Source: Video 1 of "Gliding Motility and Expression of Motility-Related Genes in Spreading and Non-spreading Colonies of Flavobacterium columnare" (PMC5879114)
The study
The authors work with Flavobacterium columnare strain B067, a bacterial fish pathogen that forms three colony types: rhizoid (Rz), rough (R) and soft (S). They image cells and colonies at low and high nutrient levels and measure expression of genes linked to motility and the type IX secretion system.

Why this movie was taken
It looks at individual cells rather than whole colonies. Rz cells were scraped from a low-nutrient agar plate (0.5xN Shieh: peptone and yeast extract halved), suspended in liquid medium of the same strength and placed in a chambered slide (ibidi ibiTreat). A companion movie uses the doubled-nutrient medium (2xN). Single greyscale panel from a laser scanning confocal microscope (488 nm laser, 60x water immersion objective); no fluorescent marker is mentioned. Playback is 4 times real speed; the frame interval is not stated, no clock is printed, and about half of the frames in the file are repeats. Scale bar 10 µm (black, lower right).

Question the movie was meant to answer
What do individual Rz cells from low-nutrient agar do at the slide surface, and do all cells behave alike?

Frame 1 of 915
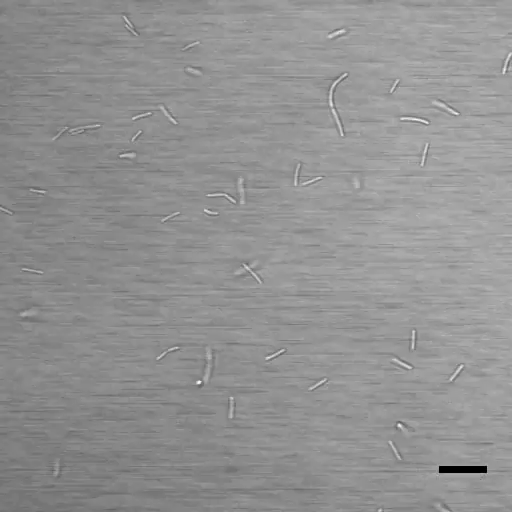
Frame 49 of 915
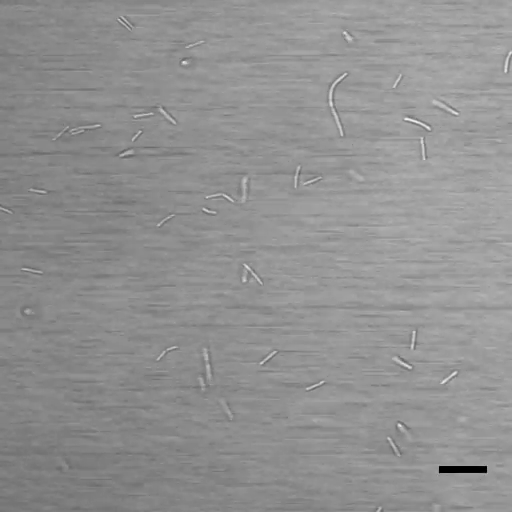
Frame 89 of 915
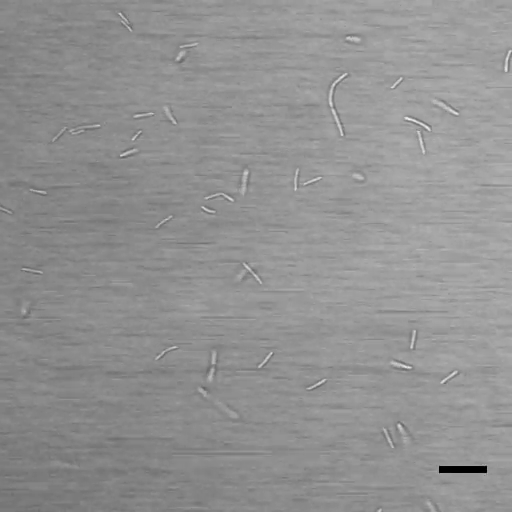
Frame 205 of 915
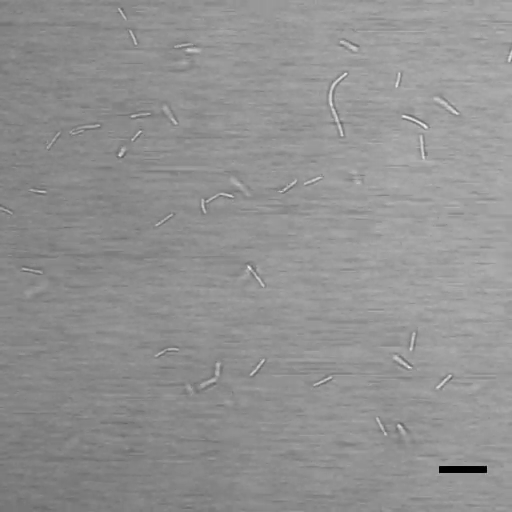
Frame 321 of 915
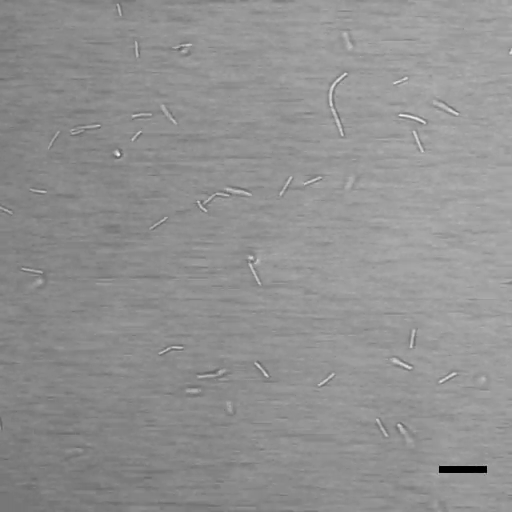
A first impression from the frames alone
The kinked cell creeps forward and turns one way throughout, as if sliding along its own bent axis. The notes use this cell as a near-fixed reference, but in the close-ups it moves steadily. Its longer arm lies almost horizontal at frame 1, slopes about 30° by 205, about 55° by 444, and about 75° by 758-915, with little reversal. The kink shifts roughly 3-4 µm toward the far-left side and the leading tip moves down by a similar amount. The short arm turns in the same sense, so this is mostly whole-body turning, not flexing. A bent rod sliding lengthwise toward that arm should turn in this sense, so cell shape could be steering a slow glide (inference). Thermal turning would be expected to reverse more. The small cell's swings in notes 14-17 were judged partly against this moving partner.

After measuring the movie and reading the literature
A bent bacterium turns as it slides
One bent fish-pathogen cell crept about 3 micrometres lengthwise while turning about 60 degrees one way, and other bent cells in the same movie turned the way their bend predicts in 48 of 57 steps, but no dead or non-gliding cells were filmed to show that the gliding motor causes this.

No killed cells, gliding mutants or clock exist for this experiment, so the cause of the motion cannot be settled here. What the cell does can.

Against a stuck neighbour that moves less than 0.2 px, the kinked cell's long arm turned from 3 to 73 degrees, with 20 of 22 windows in one direction; the short arm turned 49 degrees, less steadily (16 of 22). Most of the change is whole-body turning, but the bend also opened by about 20 degrees. Movement was mainly lengthwise: 15 px (3.1 µm) along the body, backwards in 1 of 22 windows. The kink ended on the long arm's former line, as if the cell slid along its own track.

Shape alone does not explain it. Sliding a rod of this curvature that far should turn it 24 degrees; it turned 62, and the timing matches loosely. Pivoting may add the rest, although no body point stayed fixed. A blurred rod lies close to the short arm from the start and the small cell touches the tip later, so pushing is not excluded.

Other cells test the principle. A curved cell slid forward, back and forward, and turned in the predicted sense in 18 of 22 windows (r=0.76). After its visible curvature changed sides only 3 of 5 windows agreed. In an anchor-free test without the central cluster, bent cells turned as predicted in 48 of 57 windows; 11 of 13 tracks agreed, one tied, one opposed (rho 0.69, p=0.0045). Some tracks are the same cell, leaving about 11. Straight cells gave 45 of 92, but so little turning is predicted for them that this mainly argues against artefact. The slope was 1.6 rather than 1. An earlier list had 6 of 32 negative correlations, one strong. Video 2 gave 31 of 48, p=0.048, 15 of 24 for larger slides, p=0.13, and a null first pass: suggestive at best.

A passive bent rod pushed lengthwise should show the same sign (inference), so motor steering is not shown. Persistence argues for activity in the kinked cell, but that cell was picked afterwards.

The source paper reports straight gliding, end attachment and rotation, without measurement in the passages read; none of its four figures or supplement captions shows single-cell motion. Curvature-guided gliding is established in diatoms and axial rotation in F. johnsoniae. What remains is a modest new case: a sign link between bend and turning in about 11 cells of one movie. Two relevant papers could not be opened.

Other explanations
1. Pivoting about an attached end or adhesin, as the source paper describes (0.25 as main cause; likely contributor). For: 2.6-fold excess rotation, rotation pole about 12 px from the body. Against: neither end nor kink stays fixed and the pole moves between quarters of the movie. Motor not tested.
2. Brownian motion of a loosely bound bent rod (0.2). For: my drag calculation gives same-sign coupling for a passive bent rod too (slope about 0.5, towards 1 near a sticky surface), so the population sign test alone cannot exclude it; no dead cells. Against: persistence p<0.0001, though for a cell chosen afterwards; 1 backward window of 22; slope above 1.
3. Pushing by neighbours (0.2). A blurred rod lies within a few px of the short arm from f1 and overlaps it about f283-430; the small cell touches the tip from about f141. Against: the long arm had already turned to 16 degrees at f101, before the small cell touched. Contact with the blurred rod from the start is not excluded.
4. Rolling or flexing changing the projected bend: real but partial (bend opens about 20 degrees).
5. Drift, flow or repeated frames: excluded.

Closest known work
Nearest in organism and machinery, PMC9870892 (passages opened): F. johnsoniae cells rotate counterclockwise about the long axis while advancing. Differs: the passages seen do not relate a bent body to turning.
Nearest in principle, PMC13056149 (passages opened): local raphe curvature predicts path curvature in gliding diatoms. Same geometry, different organism and motor.
PMC12956854 (passages opened): curved cyanobacterial filaments turn right and backtrack their trace on reversal. Long flexible filaments, chiral bending.
PMC8986121 (passages opened): SprB moves on a helical track, powered by PMF; no body-curvature result in passages seen.
PMC5879114: source.
PMC5018149 and PMC11287263 could not be opened, so earlier reports may exist.
Left as new: a measured sign link between bend, slide and turning in F. columnare, in about 11 cells of one movie.

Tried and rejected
First fit jumped to the neighbouring rod after f321; replaced by an anchored fit. Drift test failed, redone; only the stuck cell gave usable values. Pure pivot about a fixed point rejected. Constant-curvature steering alone rejected. The lower-left bent cell's arc fit ran out of time; by eye it is bent one way, straight near f379-567, then bent the other way. First population test included fragments of the central cluster; repeated without them. Corrected on checking: in the second cell the disagreeing windows are f89, f409, f689 and f849, not f649. No calls remained for dead-cell substitutes, Videos 3-9 or a synthetic moving-arc test in Video 2.

